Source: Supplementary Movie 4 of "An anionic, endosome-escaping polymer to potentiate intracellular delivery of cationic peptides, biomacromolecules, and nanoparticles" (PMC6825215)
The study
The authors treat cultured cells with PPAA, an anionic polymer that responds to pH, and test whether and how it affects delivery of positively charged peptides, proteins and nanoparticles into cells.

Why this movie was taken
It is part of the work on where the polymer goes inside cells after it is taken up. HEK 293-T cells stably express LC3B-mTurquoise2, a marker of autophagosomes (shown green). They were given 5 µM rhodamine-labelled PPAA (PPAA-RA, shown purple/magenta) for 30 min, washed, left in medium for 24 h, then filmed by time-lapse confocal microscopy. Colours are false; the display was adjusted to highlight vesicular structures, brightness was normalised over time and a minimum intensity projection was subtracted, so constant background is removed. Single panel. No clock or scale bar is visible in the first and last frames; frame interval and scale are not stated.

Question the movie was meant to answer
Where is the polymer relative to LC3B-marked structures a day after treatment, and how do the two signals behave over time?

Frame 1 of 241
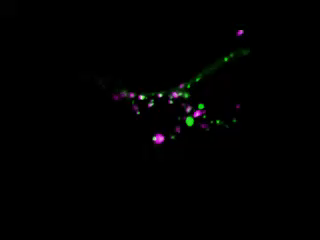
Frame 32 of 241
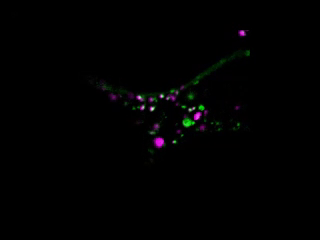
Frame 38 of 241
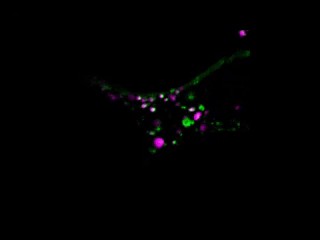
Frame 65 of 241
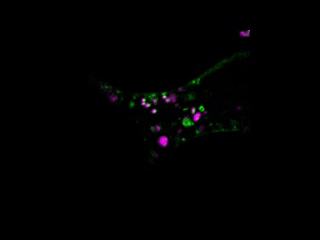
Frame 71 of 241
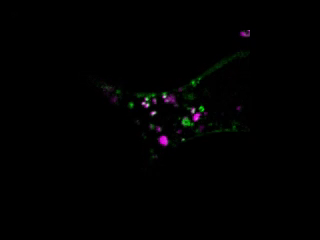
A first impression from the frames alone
Two LC3B bodies go from filled to rimmed, and the larger then opens and fades. Seen, in corrected order: both bodies are filled and bright in the opening images (1, 35, 68, 101, 134, 167, 200, 233, 239). The larger becomes a knobbed ring (21-62), mottled (104-116), an inverted arc (123-170), then a faint trace. The smaller is ring-like by about 62-82 and dims later. Inference: LC3B lies on membranes of swollen vacuoles that hollow, open or tubulate, or luminal LC3B is degraded first and leaves a rim. A shared change in two neighbours touching a polymer-rich organelle could reflect a local ionic or membrane stress. Early display saturation and slow focal drift could produce the same sequence.

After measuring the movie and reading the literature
A large LC3B ring dims, opens and disperses
In the one polymer-treated cell filmed, one of three large bodies carrying the autophagy marker LC3B dims, is seen as a closed ring and then opens into an arc, but its "filled" look at the start was at the display's brightness ceiling, so real hollowing is not shown.

The tests that would decide the biology cannot be run here: there are no unsaturated raw data, no depth stacks, no membrane, lysosome or damage marker, and no untreated LC3B cell. What follows is one cell in one movie.

The cell holds a large LC3B body about 2 µm across (inferred from the Fig. 4h scale bar), a smaller one above it, and a polymer-rich vesicle between them. The images were saved in alphabetical order; sorting them to 1-80 removes every jump. The interval is not stated.

The large body does change. It starts as a bright disc, is a closed ring from about image 17-18, opens at its lower right near image 45-46, and ends as an arc and scattered remnants while a knob on its side becomes a beaded strand. Its LC3B falls by more than half. A ring test is positive for it at images 18-42 and stays near or below zero for the polymer vesicles and an upper-left LC3B body. So the closed ring and opening are secured in 1 of 3 large LC3B bodies.

The "filled to rimmed" step is much weaker. The opening disc lies at the display ceiling, and ring images doubled and clipped there look just as solid. Against an always-present rim, the ring test is negative at images 10 and 14. After clipping, the lumen is somewhat dimmer relative to the rim, but the trend is noisy: 0.81, 0.83, 0.75, 0.75, 0.66, 0.81, 0.59. Modest real hollowing is possible, not shown.

The small body dims, but its central dip is at most 8 grey levels before image 44, and its ring score barely exceeds zero twice. The published still suggests a dark centre. A shared change in both bodies is not established. Because both dim, a local focus change stays possible, although the polymer vesicle between them, total LC3B and sharpness are stable.

The plainest reading is late turnover of an LC3B-coated vacuole. Transient LC3 on vacuoles is known (PMC9082624), as are marker loss (PMC9794774) and autolysosome tubulation (PMC6697732). Polymer-induced stress is untested: the rise in red/green comes mostly from falling green, since red shows no trend.

The paper shows this ring in Fig. 4h, arrowed as colocalisation, and says colocalised areas stay associated over time. The passages read do not mention dimming or opening. Supplementary Figs. 19 and 20 contain no LC3B. What is left as new is a single opening event of a familiar kind.

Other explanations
(1) True hollowing, luminal LC3B lost first. FOR: lumen/rim is lower by t34-t42 (0.59-0.81) than at t18-22 (0.81-0.83), mostly unclipped; ring score turns positive only at t18. AGAINST: noisy, early lumen unmeasurable, rim falls too. 0.18.
(2) Local focus or z-shift through a shell. FOR: single plane; tracked objects move 2-7 px (about 0.4-1.5 µm) downward; both neighbouring LC3B bodies dim. AGAINST: polymer vesicle between them and overall sharpness are stable; a rigid shell leaving focus should not open on one side and shed beads; area does not grow steadily. 0.17.
(3) Overlapping LC3B objects separating. FOR: knob and strand. AGAINST: a single closed rim persists t18-t43. 0.10.
(4) Polymer-driven rupture or ionic stress (the reader's idea). FOR: red/green on the large body rises to 0.31 at t35-37 while the small body stays 0.09-0.15; a polymer spot at one arc end from about t46; Fig. 4h arrows the ring as colocalised. AGAINST: red sum shows no trend (1.2-2.7k), so the rise is mostly falling green, plus colour-compression bleed; polymer vesicle adjacent from t1; the small body, also adjacent, does not open; no untreated cell. 0.05.
Bleaching alone is unlikely (total green stable, though brightness was normalised by the authors).

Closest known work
Nearest: PMC9082624 (passages opened). GFP-LC3A is recruited to single-membrane phagosomes and transiently to entotic vacuoles, with duration measured. Same: temporary LC3 on a vacuole rim. Differs: engulfed particles or cells, LAMP1/Rab7 markers, no polymer, no opening into an arc in the passages read. Left as new: only one LC3B ring opening and shedding a strand in a PPAA-treated cell.
PMC9794774 (passages opened): green signal lost in autolysosomes in about 374-420 s. Same: marker loss. Differs: EGFP is acid-sensitive, mTurquoise2 is acid-tolerant (established knowledge); puncta, not 2 µm rings.
PMC6697732 (passages opened): autolysosome tubulation in reformation. Resembles the strand; starvation, no polymer.
PMC8732932 (passages opened): LC3 time-lapse in HEK293T, transport and maturation; no polymer, no ring opening in passages read.
PMC12128658, PMC10481663, PMC11151102 (search abstracts only, not opened): LC3 lipidation on stressed or damaged lysosomes; relevant mechanism, not tested here.
A PPAA and LC3 search found only the source paper as relevant.

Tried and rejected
First crop missed the bodies. Centroid tracking of the large body drifted to a neighbour after about t60 and mean radial profiles blur off-centre rings; replaced by a ring-centre search with filled-body controls. Whole-image phase correlation gave inconsistent shifts, not used. The weak blocky ring in red may be colour-compression bleed, not claimed as polymer. Changing cell edges fit lateral cell movement exposed by minimum-projection subtraction, so they were not counted as focus drift. My first draft said neighbours do not dim together; this was too broad, because the small LC3B body does dim.

